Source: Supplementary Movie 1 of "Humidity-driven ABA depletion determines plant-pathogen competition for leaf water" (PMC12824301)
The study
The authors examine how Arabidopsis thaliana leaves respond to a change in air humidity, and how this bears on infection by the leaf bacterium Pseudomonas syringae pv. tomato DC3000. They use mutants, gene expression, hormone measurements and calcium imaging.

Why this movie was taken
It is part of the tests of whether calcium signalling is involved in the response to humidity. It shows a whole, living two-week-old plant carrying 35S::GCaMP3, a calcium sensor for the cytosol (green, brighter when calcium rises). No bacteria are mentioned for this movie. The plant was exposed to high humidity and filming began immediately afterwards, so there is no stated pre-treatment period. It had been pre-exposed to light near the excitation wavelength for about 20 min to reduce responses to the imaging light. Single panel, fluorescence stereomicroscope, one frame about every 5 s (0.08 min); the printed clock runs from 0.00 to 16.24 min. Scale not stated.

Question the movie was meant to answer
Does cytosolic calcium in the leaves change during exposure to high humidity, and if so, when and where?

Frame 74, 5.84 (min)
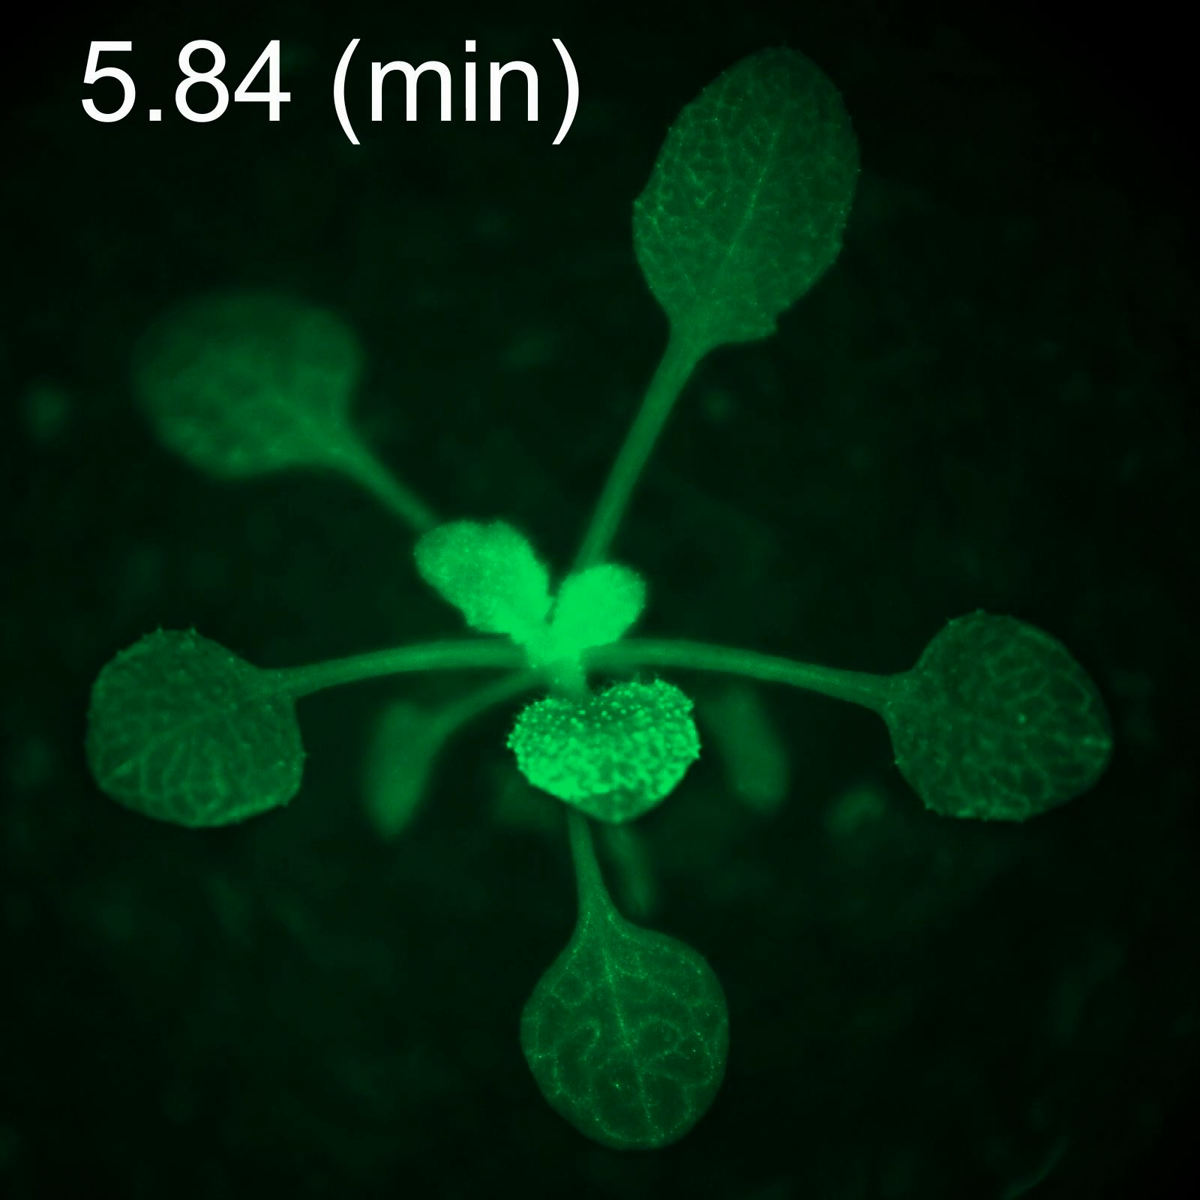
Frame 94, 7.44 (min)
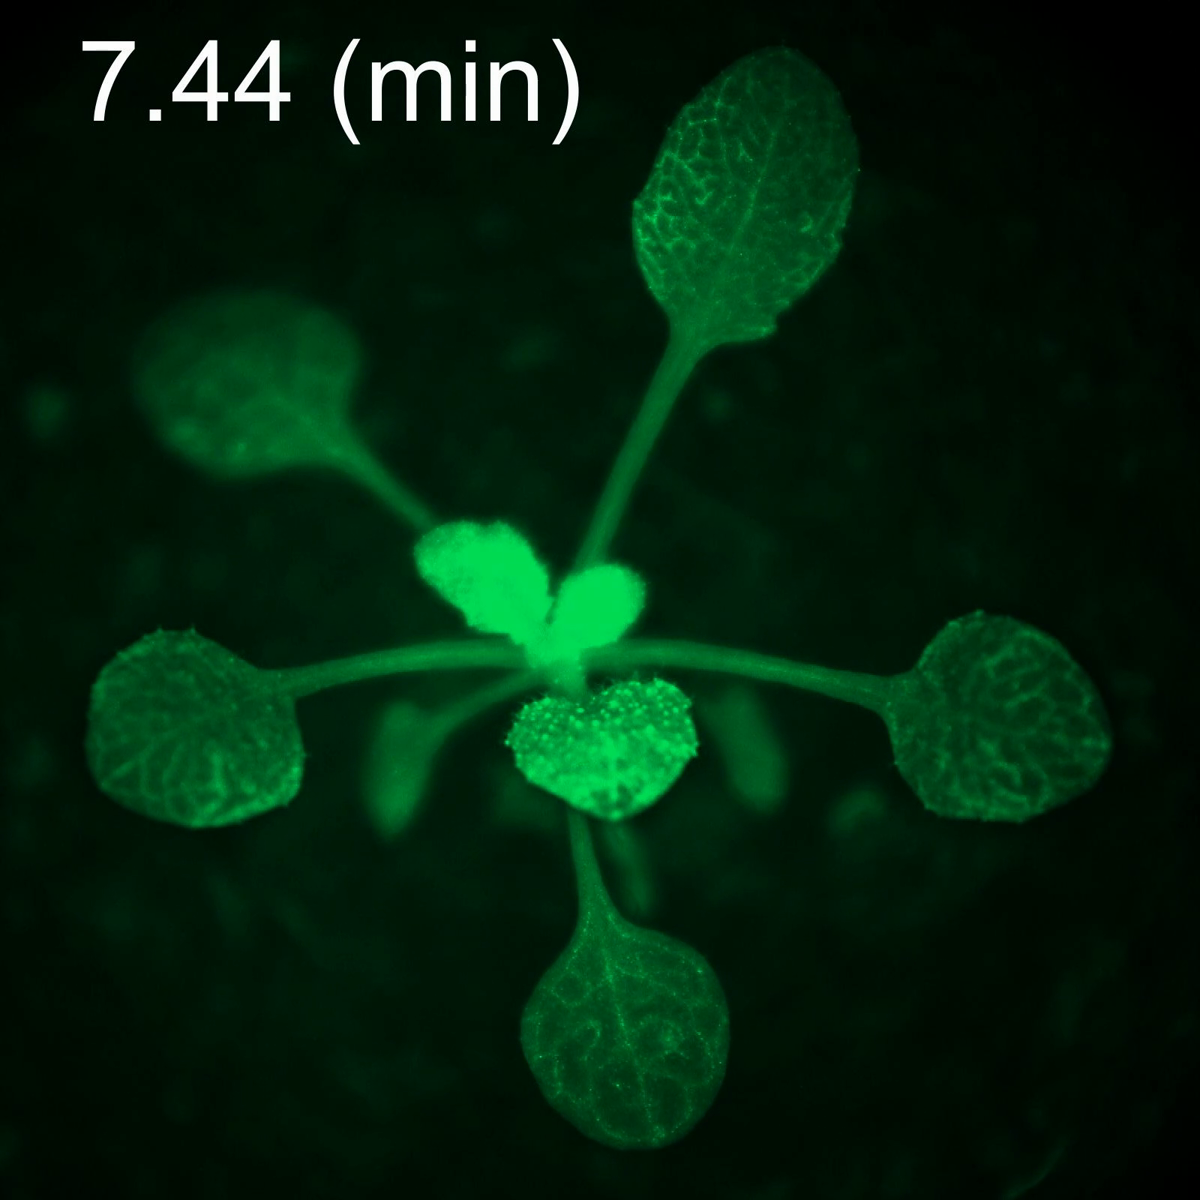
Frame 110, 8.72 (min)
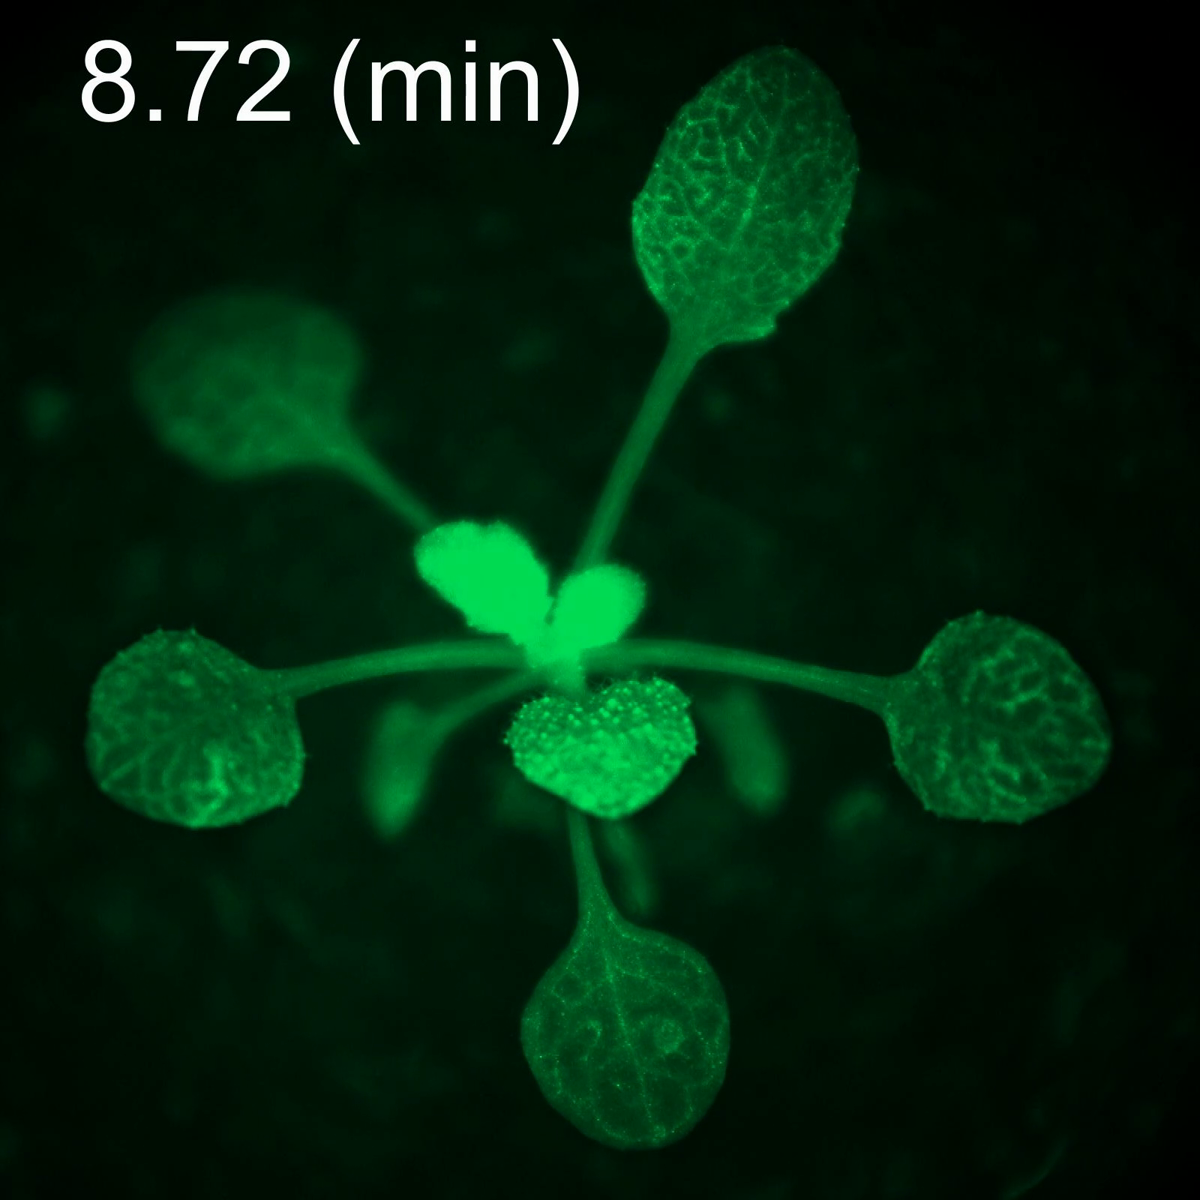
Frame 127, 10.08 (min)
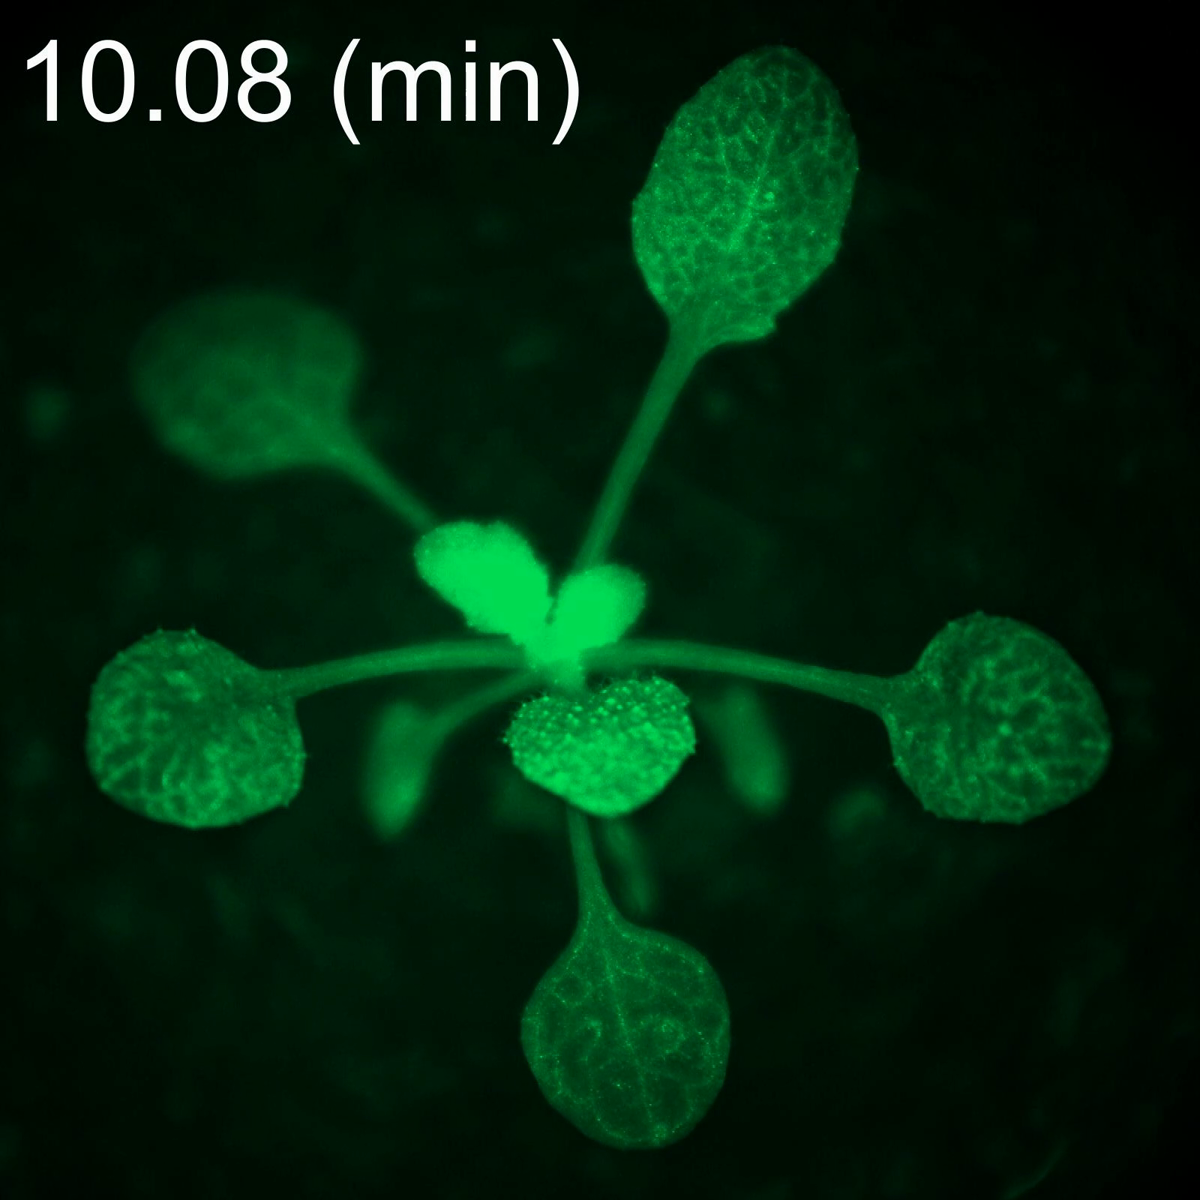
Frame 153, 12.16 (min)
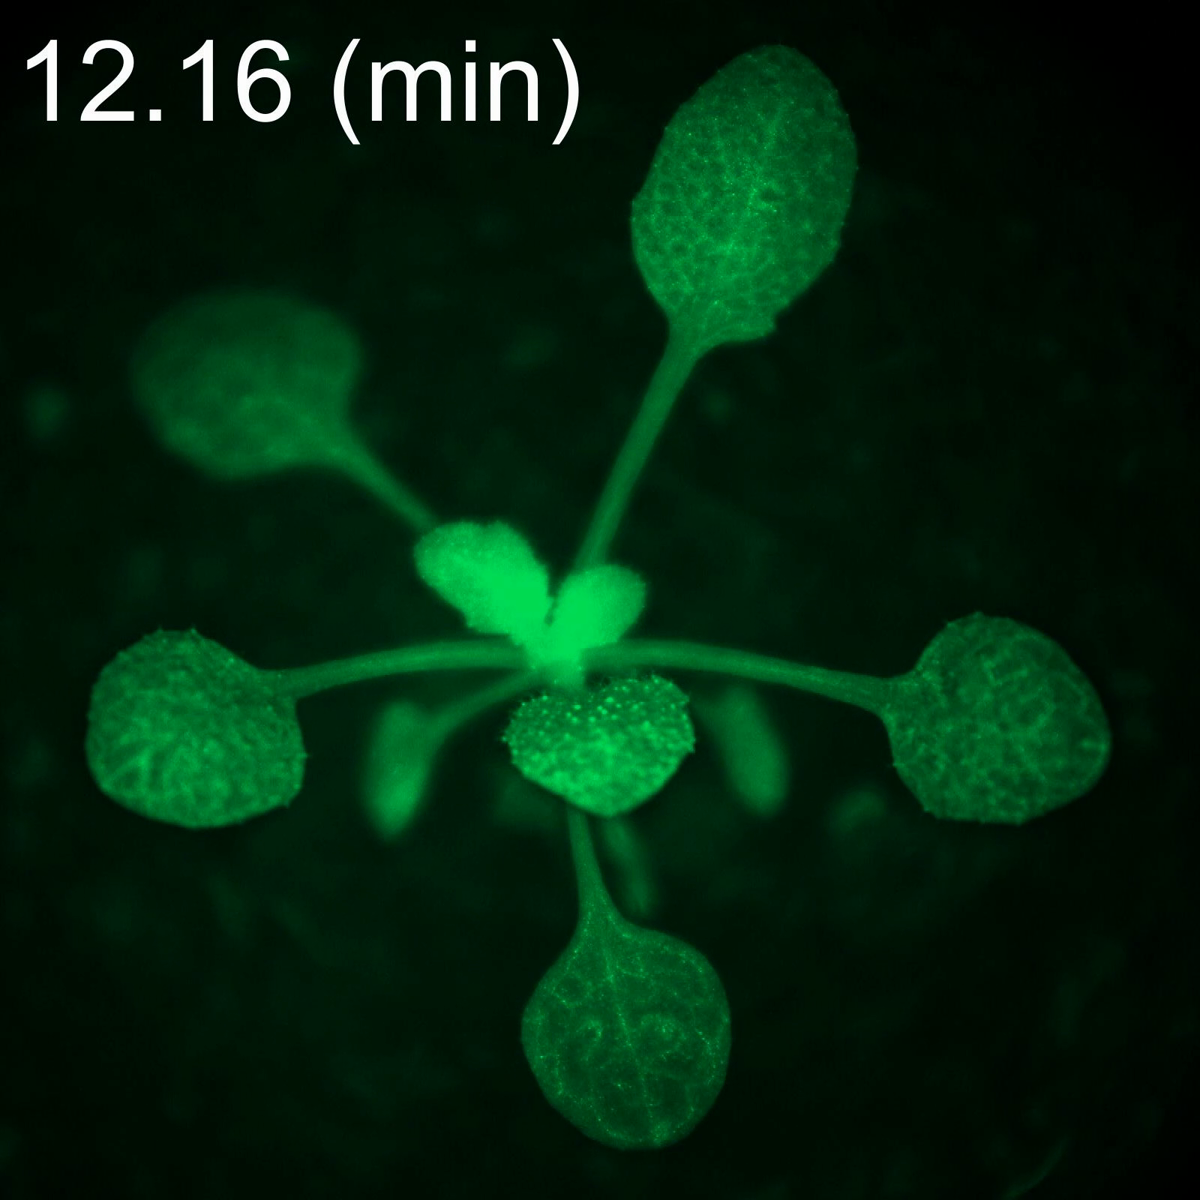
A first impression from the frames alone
Mature leaves recruit cells from the margin inward, and tissue at the midrib and petiole end responds last. Seen: edge strips brighten first, then patches fill inward over several minutes, and midrib tissue is among the last to rise and peak. The order is clear in the two round leaves. Established: a leaf edge has a thinner boundary layer and carries hydathodes, so it may sense air humidity differently from the centre. Inference: this could be a map of local water-status change crossing a threshold, or a calcium wave passed from cell to cell. It runs opposite to a signal arriving through the petiole.

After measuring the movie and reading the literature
Leaf calcium rises from sides toward midrib
In one Arabidopsis plant placed in humid air, calcium rose first along the side margins of both round leaves and reached the tissue over the midrib about three minutes later, with a weaker version of the same order in a third leaf.

This is one plant with no second movie, and no measurement here tests cause. What is seen is an order. In 3 of 3 leaves scored for the main rise, two round and one elongate, calcium rises first along the side margins and later toward the midrib. It holds in 12 of 12 quarter-blades of those leaves. In the left leaf the median onset moves from frame 89 at the far flank to 128 beside the midrib, about three minutes; the elongate leaf goes only from 102 to 116.

Two corrections to the first reading follow. Distance from the midrib explains onset better than distance from the edge, and the fit collapses when the axis is turned away from the midrib. The tip margin is later than the sides, so the whole rim does not lead. The petiole end is not last: basal margins are intermediate, and the left leaf's latest point is halfway along its midrib.

The order survives drift correction, edge trimming and fixed thresholds. Random smooth maps seldom match it in the round leaves (p at most 0.037), but in the elongate leaf p reaches 0.08 with the smoother maps. Several results do not help: the small early rise lacks the order, two weakly responding leaves show little of it, and the fall after the peak follows it in only two of three leaves.

Why the flanks lead is untested. Interior islands light up ahead of the front, which argues against a single wave from the rim, but they make up only 1-2% of new active area; the rest grows beside active tissue, as relay would also give. A hydraulic model of wide leaves predicts two side lobes beside a central vein zone (PMC9036488); that likeness is suggestive only. I favour local threshold crossing at about 45%.

The source paper shows the rise in four stills and a whole-leaf mean, with moderate-humidity leaves lacking it (Supp Fig 7). Figures 4 and 7 contain no calcium images. The text and searched supplements do not mention order within the blade. The nearest opened paper shows wound waves running the other way, out from the veins, through CNGC2/4 (PMC12411437). Hussain et al., PNAS 2024, the parallel humidity study, could not be opened, so novelty is provisional. The decisive next data are onset maps for the leaves already imaged at both humidities, and half-blade humidification.

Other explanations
1. Cell-to-cell calcium wave from the side margins. For: ~98-99% of growth is contiguous; front 1.3-1.4 px/frame; slow intercellular waves of 1.0 um/s are known around touched trichomes (PMC8904797). Against: interior islands ahead of the front. Untested: needs plasmodesmata block or half-blade humidification. ~27%.
2. Fixed tissue differences (midrib tissue thicker, differently aged or slower) with a uniform cue. For: the anatomical midrib is the best axis; midrib/petiole junction has low dF/F. Against: graded order across the half-blade, 128, 123, 118, 112, 103, 96, 89 by 15-px bands (left), not a step. ~17%.
3. Geometry or imaging artefact (curvature, focus, motion, unknown look-up table). For: right leaf drifts ~5 px; outline sharpness changes during the movie; no calcium-insensitive reference. Against: survives registration and trimming; no consistent link to starting brightness (rho 0.05, 0.31, -0.02); dF/F ~0.65, while two leaves under the same light change 0.10-0.18. ~7%.
4. Uneven arrival of humid air or droplets. For: container walls are sprayed. Against: both flanks lead in leaves facing opposite ways. ~4%.
5. Hydathode-led start. Not supported: tip margin later than sides in all 3 leaves; individual hydathodes not located.

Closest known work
Nearest opened: PMC12411437. Root-wound Ca2+ waves enter leaves by the vasculature and spread outward from midrib and minor veins, needing CNGC2/4. Same channel family implicated in the humidity response; direction is opposite. What is left as new is the flank-to-midrib order after a humidity rise, in 3 leaves of one plant.
Not opened, main gap: Hussain et al., PNAS 2024, cited by the source: humidity raises Ca2+ through CNGC2/4. Not returned by the searches; may contain spatial images.
PMC8904797 (opened): touched trichomes start concentric waves, 1.0 um/s; same sensor, other stimulus.
PMC10511701 (opened): tip touch, Ca2+ spreads toward petiole.
PMC9036488 (opened): steady-state hydraulic model, lateral lobes in wide leaves; no calcium.
PMC3679039 (opened): midrib-to-margin stomatal and temperature gradients in giant Alocasia leaves; no calcium.
PMC3927637, PMC5765038 (opened by keyword): no such pattern found.

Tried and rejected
Whole-rim or hydathode-led start: tip margin lags the sides in 3 of 3 leaves. Petiole end last: not upheld. Drift: registered, result stands. Starting brightness as sole driver: no consistent link. Same order in the early small rise: not found. Lower and upper-left leaves: weak response, little order; the lower-leaf mask was clipped by the crop. Heart leaf: first map began too late; early window suggestive, not tested against a null. Checks cropped the tops of the round leaves; left leaf re-viewed whole in checks. Midrib lines were placed by eye; in the left leaf a 15-degree rotation fits slightly better.

